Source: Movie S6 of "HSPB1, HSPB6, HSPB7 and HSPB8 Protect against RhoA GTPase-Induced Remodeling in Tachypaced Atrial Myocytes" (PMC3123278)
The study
The authors use HL-1 cells, a line derived from adult mouse atria, as an in vitro model of atrial tachycardia. They overexpress each of the ten human small heat shock proteins (HSPB1 to HSPB10) in turn, pace the cells electrically at a fast rate (4 Hz) or a normal rate (1 Hz), and measure calcium transients.

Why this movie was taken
It is one of a series with one movie per HSPB member, plus 1 Hz and 4 Hz controls. Here the cells were transfected with HSPB4 (alphaA-crystallin) and paced at 4 Hz for 8 hours before filming. They were loaded with the calcium dye Fluo-4 (green, brighter when calcium rises) and filmed live on a Nipkow confocal system with a 40x objective at 37°C; the methods say recording was done during 1 Hz stimulation. Single panel, 200 frames. The caption gives 2 ms between images, but no clock is printed, so the real duration is unsure. No scale bar.

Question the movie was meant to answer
What do the calcium transients look like in HSPB4-overexpressing myocytes after 8 hours of fast pacing?

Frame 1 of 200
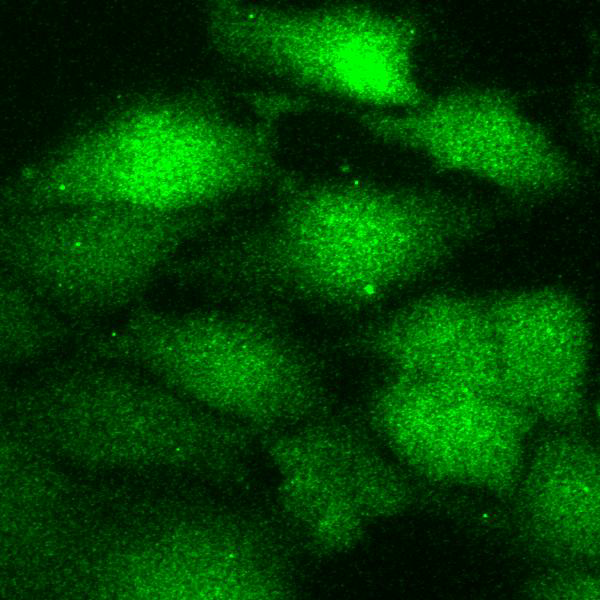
These HL-1 atrial myocytes form a patchy sheet, some packed edge to edge like the cluster of three in the close-up, others separated by dark gaps. In cardiac myocytes, each action potential opens L-type channels, and the entering calcium triggers ryanodine receptors to release much more from the sarcoplasmic reticulum. SERCA then pumps it back, while the sodium-calcium exchanger expels the rest. HL-1 cells are also known to couple through gap junctions (PMC3938655), so neighbours can fire together.

Hours of fast pacing load such cells with calcium repeatedly, and in tachycardia models the transient shrinks as channels and contractile proteins are lost. The experiment asks whether HSPB4, a chaperone that binds unfolding proteins, preserves that transient. HSPB4 itself is not labelled, so the frame cannot show which cells express it. In the companion 1 Hz and 4 Hz control movies, transients recur about every 30 frames; if those and this were filmed alike during 1 Hz stimulation, one frame lasts about 33 ms rather than 2 ms.

At this moment Fluo-4 fills the cell bodies diffusely, with no wavefront evident. A few cells are much brighter than their neighbours, but Fluo-4 is not ratiometric, so dye loading and cell thickness could explain this as well as higher calcium. The small bright dots could be detector noise, debris or trapped dye. One frame cannot separate rest from a transient; the test is whether each cell brightens and recovers against its own baseline.

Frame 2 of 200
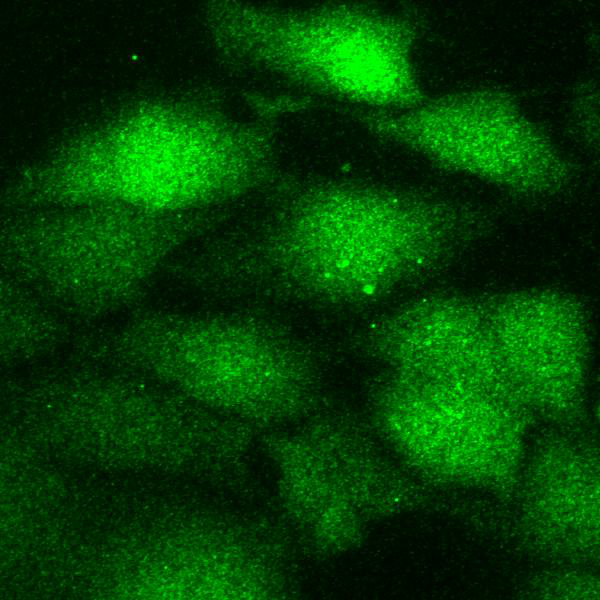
The myocytes show no calcium transient over this interval. Fluo-4 stays within a few percent of its previous level in the cell bodies, including the cluster of three, and no cell shortens visibly. At 1 Hz, cells spend much of each cycle in diastole, with ryanodine receptors mostly closed and SERCA holding cytosolic calcium low, so rest is the likeliest reading. Two similar frames could also fall on a sustained plateau, or be too close in time to catch a rise.

The central cell shows several compact bright spots near its lower edge, beside one that persists. They could be dye-filled vesicles or, less likely, local calcium release; a spark should spread and fade, which one frame cannot show. Most other dots have vanished or appear elsewhere, as detector noise or drifting particles would.

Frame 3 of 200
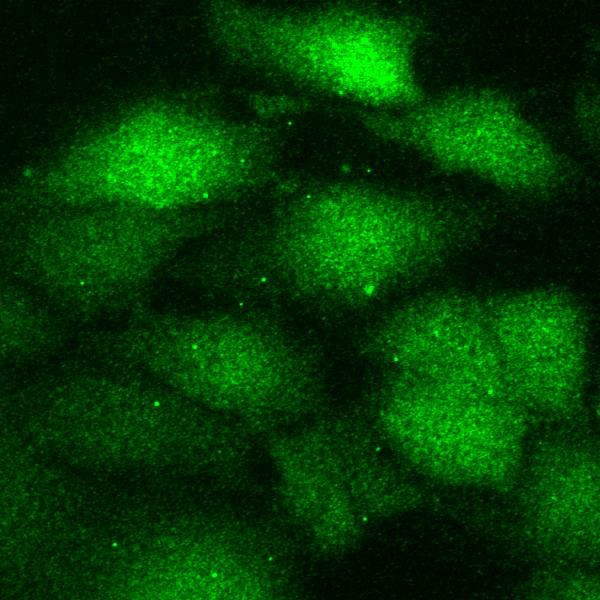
The myocytes still show no calcium transient, although Fluo-4 dims in nearly all of them at once. The central cell, the cluster of three and the dim cells on the other side of the sheet each lose about a tenth of their signal in this single step, and the fixed spot at the central cell's lower edge dims too. SERCA and the exchanger would hardly lower calcium by the same fraction in cells of every brightness, and trapped dye should not follow cytosolic calcium, so weaker excitation light is the likelier cause. No cell shortens clearly, and the response to a stimulus has yet to be seen.

The extra spots in the central cell have gone, leaving only the one at its lower edge, in the same place. That persistence fits dye held in a vesicle or a particle attached to the cell. The others lasted one frame and left no spreading halo. Cardiac sparks last roughly 30 ms at half height in other work (PMC3163583), about one frame at the interval inferred here, so brief release cannot be excluded from duration alone. But isolated dots come and go across the whole field, favouring noise.

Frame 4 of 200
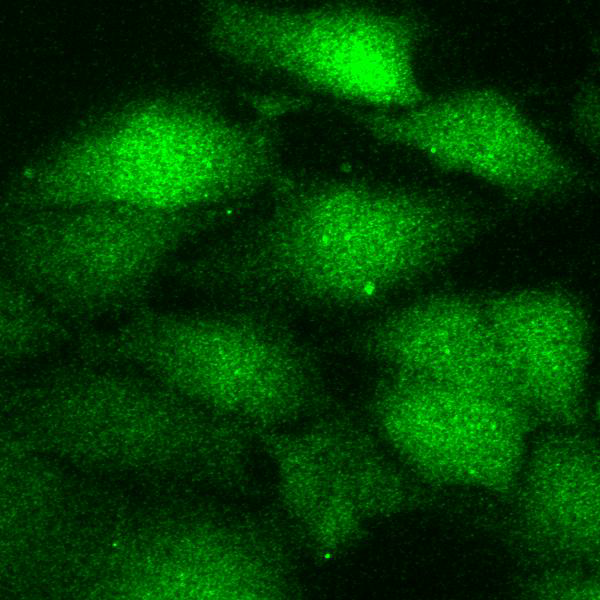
The myocytes still appear to be at rest, with no transient spreading through the sheet. Most cells, including the cluster of three, now regain much of the signal they lost in the previous frame, and the fixed spot in the central cell recovers with them. A paced, coupled sheet could also brighten together, but cells with very different dye levels rise by similar fractions and only return toward where they began. Recovering excitation light explains that more simply than new release of calcium.

The thin cell below the cluster keeps its outline, with its compact lobe in place, so there is no sign of contraction here.

The central cell keeps its lower-edge spot, further supporting trapped dye or an attached particle. The fainter spots inside it are new and show no spreading halo, so they cannot be called sparks.

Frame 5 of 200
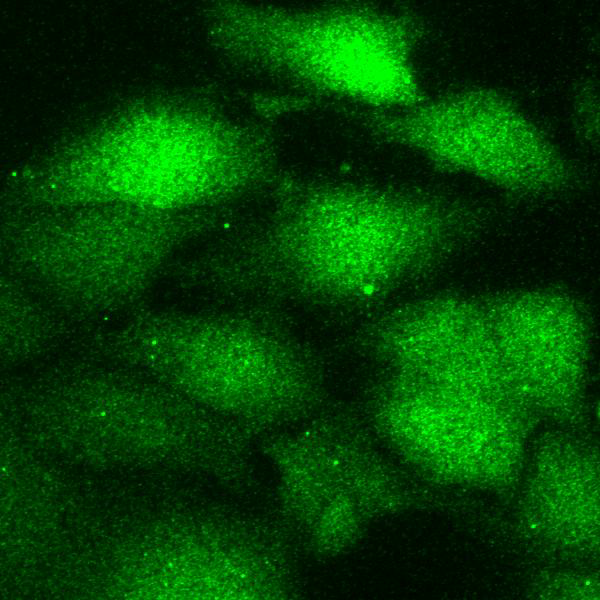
The myocytes are not starting a calcium transient that can be told from changing light. Fluo-4 rises by roughly a tenth in most cells at once, the dim lower-left ones and the cluster of three included, completing a recovery that began one frame earlier. The fixed spot at the central cell's lower edge rises with them. An action potential that opened L-type channels across the sheet could act on separated cells together, but it would be expected to raise calcium by different amounts in different cells and should not brighten trapped dye. A common fraction in every cell fits brighter excitation. The companion control movies carry the same rapid, sheet-wide flicker on top of their much slower paced transients, which supports this reading.

No cell clearly shortens. The central cell's faint interior spots have gone without a halo, while its lower-edge spot stays, again favouring trapped dye or an attached particle.

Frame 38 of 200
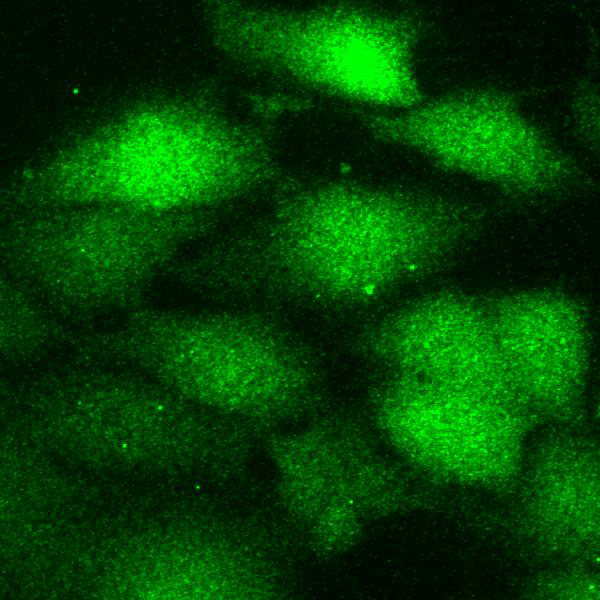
The cluster of three begins to gain Fluo-4 signal slowly, while most separate cells stay level. Averaged over the rapid flicker, the upper-left cell is about 15% brighter than at the start, the lower about 10% and the right-hand one about 7%, with outlines unmoved. The central and upper cells remain within a few percent. A slow, unequal rise in touching cells could be calcium leaking from the stores faster than SERCA and the exchanger clear it; slight thickening could add to it.

The large cell cut by the lower edge of the field behaves differently again. It brightens until about frame 12 and then fades, its side toward the thin cell peaking roughly 15 frames before its far side. That lag suggests a slow calcium wave crossing the cell, though movement of the cell body cannot be excluded.

The rapid brightness cycle, about four frames long, is shared by every cell in proportion and by the fixed spot, so it is most likely excitation flicker. Near one stimulus should have fallen in this interval, and no cell shows a paced transient.

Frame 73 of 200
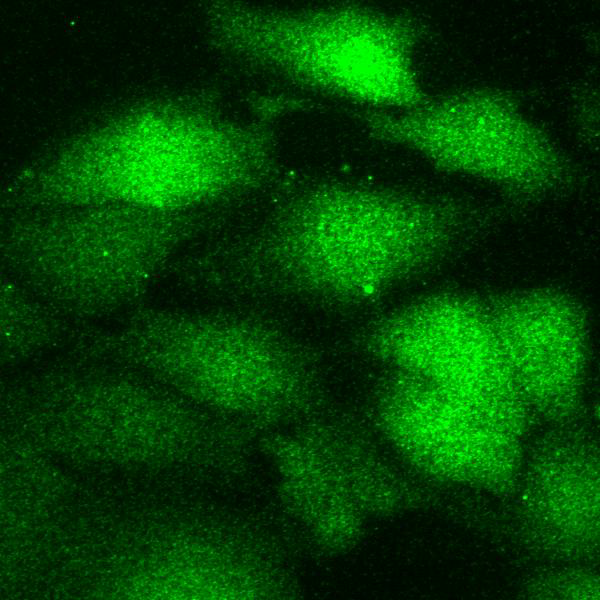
Within the cluster of three, the upper-left myocyte has raised its Fluo-4 signal strongly, about a third above its level at frame 38 and half above its start. The rise is smooth, steepest over frames 40 to 65 or roughly a second at 33 ms per frame, and strongest toward the inner end where its partners meet. The lower and right-hand partners gain only a few percent, and the central and upper cells almost nothing, so changing light cannot explain it. The fixed spot and cell outlines stay in place, which argues against drift of focus.

The dark notch between the upper-left and lower cells was there from the first frames and has not moved; it looks deeper because the cell above it is brighter. A slow calcium rise in one cell, probably from store release outpacing SERCA and the exchanger, is therefore the simplest reading, although thickening could add dye to the optical section. It is far slower than an HL-1 transient, which peaks in about 60 to 220 ms (PMC3938655), and it does not repeat with the stimulus.

Elsewhere no paced transient appears, so this local change is not evidence of a response preserved by HSPB4.

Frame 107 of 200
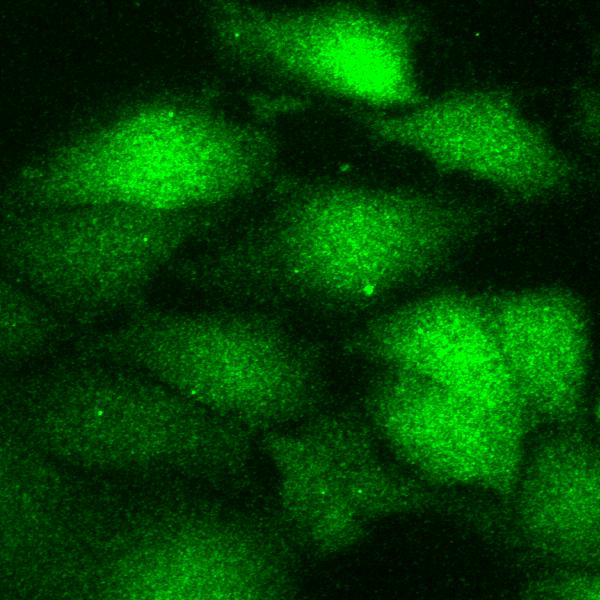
The upper-left myocyte of the cluster has reached its highest Fluo-4 level, around frame 96, and holds close to it. A signal kept high for more than a second without repeating is not a paced twitch; it suggests calcium release and removal balancing at a raised level. Its right-hand partner climbs a further 7%, while the lower one stays level, so whatever drives the rise is not shared equally across their contacts. The notch between the upper-left and lower cells keeps its place and merely stands out against the brighter cell.

The large cell at the lower edge of the field has brightened again. Its side toward the thin cell peaked near frame 94 and is already fading, while the far side is still rising. This repeats the order of its first rise about 85 frames earlier, which strengthens the case for a slow, recurring calcium wave.

The central and upper cells remain steady apart from the flicker. About one stimulus should fall in each 30 frames at 1 Hz, yet no synchronous transient appears here.

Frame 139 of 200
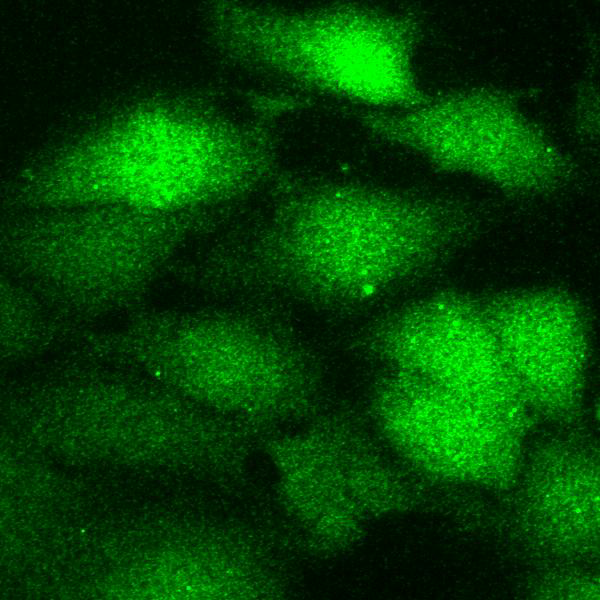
The upper-left myocyte of the cluster is now clearing its raised calcium, losing about 12% of its Fluo-4 signal since frame 107. The fall takes the best part of a second, much slower than the decay of a normal HL-1 transient, which is nearly complete in 400 to 550 ms (PMC3938655). SERCA and the exchanger may be working against continued release. The right-hand partner still creeps upward by about 5%, and the lower one is level. Outlines and the notch between the cells have not moved, so drift of focus or reshaping is unlikely to be the main cause.

The wave in the large cell at the lower edge has ended: the cell is back near its lowest level, having faded by about 14%.

The separate cells show no transient of their own. The rapid dips that all cells share recur on the same four-frame cycle and scale with each cell's brightness, so their shape says nothing about ryanodine-receptor release or SERCA. HSPB4 protection is not in evidence here.

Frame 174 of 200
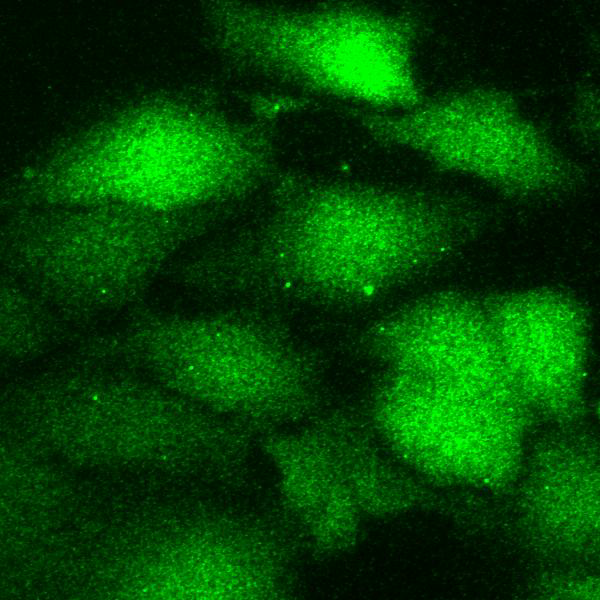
The lower and right-hand myocytes of the cluster now raise their Fluo-4 signal together, each by about 10% since frame 139, while the upper-left cell keeps slowly fading. The peak of activity has thus moved within the cluster. Signalling through gap junctions could do this, since HL-1 cells express connexins (PMC3938655), but independent slow release in each cell would look the same.

The large cell at the lower edge brightens a third time, more strongly than before. Its side toward the thin cell peaked near frame 168 and is fading, while the far side is still rising, as in the earlier two events. The interval is about 75 frames, or 2.5 s at 33 ms per frame, so the wave does not follow a 1 Hz stimulus. Spontaneous release from overfilled stores is a possible cause. The thin cell below the cluster also gains about 7%.

The separate upper and central cells stay level. The brightness cycle they share still occupies four frames, affects the fixed spot, and is best read as excitation flicker, not as paced transients.

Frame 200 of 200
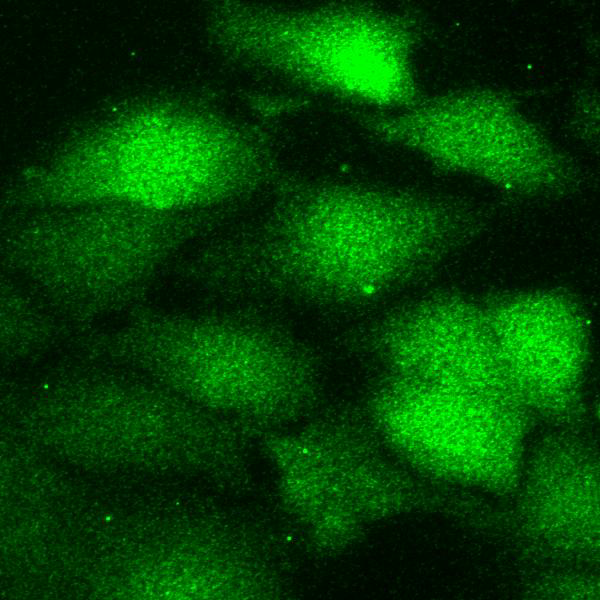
The upper-left myocyte of the cluster has lost a further 7% of its Fluo-4 signal and ends about 60% of the way back from its peak, still brighter than it began. Its partners hold their raised level, the lower one near 27% and the right-hand one near 40% above their start. Outlines have not moved, so a calcium rise that is being cleared in one cell and sustained in two is more likely than reshaping, though thickness was not measured. The third wave in the large lower-edge cell has passed, leaving it dim again.

The central and upper cells end near their starting level. The four-frame dips continue to the end in every cell and in the fixed spot, as flickering excitation would produce. They are not the 1 Hz response: in the companion controls that response comes every 30 frames or so, which makes this movie about 6.7 s long with six or seven stimuli expected. None evoked a visible transient here. The 4 Hz control without HSPB4 still shows small ones, so this field gives no sign of protection.

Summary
HL-1 atrial myocytes raise calcium when L-type entry triggers ryanodine-receptor release, and lower it through SERCA and the sodium-calcium exchanger. Here no cell shows a paced transient. The central and upper cells hold their Fluo-4 baseline within a few percent from frame 1 to frame 200. Every cell also dips together about every four frames, in proportion to its brightness; the fixed dye spot and the control movies show the same cycle, so this is excitation flicker.

The real changes are slow and local. In the cluster of three, the upper-left cell climbs from about frame 25, peaks near frame 96 at more than half above its start, then loses about 60% of the gain. The right-hand cell rises throughout, by about 40%. The lower cell gains about 13% early, pauses, and rises again from about frame 140 to 27%. Outlines stay put, so calcium is likelier than reshaping, though cell thickness is unknown. The large cell at the lower edge brightens three times, near frames 10, 94 and 168 on its side toward the thin cell, with the far side following about 15 frames later. In the companion controls, transients recur every 30 frames; at 1 Hz that gives about 33 ms per frame, so this movie lasts about 6.7 s.

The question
The calcium transients are absent in this field. Six or seven stimuli should fall within it, yet the signal at the 30-frame rhythm is typically below 1% of each area's brightness. The same measure gives about 40% in the 1 Hz control and 11% in the 4 Hz control. After 8 hours of fast pacing, these HSPB4-transfected cells therefore respond no better than unprotected ones, and here less. The HSPB6 movie, in contrast, shows clear transients every 30 frames. This agrees with a later review that lists HSPB1, HSPB6, HSPB7 and HSPB8, but not HSPB4, as protective in tachypaced HL-1 cells (PMC5465041). It is one field, expression is not labelled, and failed stimulation cannot be excluded.

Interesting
1. The upper-left cluster cell starts to fade before its lower neighbour's second rise. A slow calcium signal could have passed through gap junctions, perhaps carried by IP3, but independent release in each cell, or thickening, could look alike. The timing is sure; the link is a guess. Repeat with a calcium-insensitive volume dye and z-stacks, with and without carbenoxolone, a gap-junction blocker.

2. The large lower-edge cell brightens about every 75 to 85 frames, roughly 2.5 to 2.8 s, each time in the same direction. It may be making spontaneous calcium waves from overfilled stores, out of step with pacing, although movement of the cell body is not excluded. The recurrence is sure; the cause is not. Record the stimulus marker, switch pacing off, and block ryanodine receptors or IP3 receptors in turn.

3. Resting Fluo-4 differs strongly between cells, and the ranking of the separate cells lasts throughout. It may reflect dye loading or thickness, or real differences in diastolic calcium, possibly linked to HSPB4 level. The difference is certain, but a calcium cause is only a guess. Test with ratiometric Fura-2 and tagged HSPB4, comparing expressing and non-expressing neighbours.

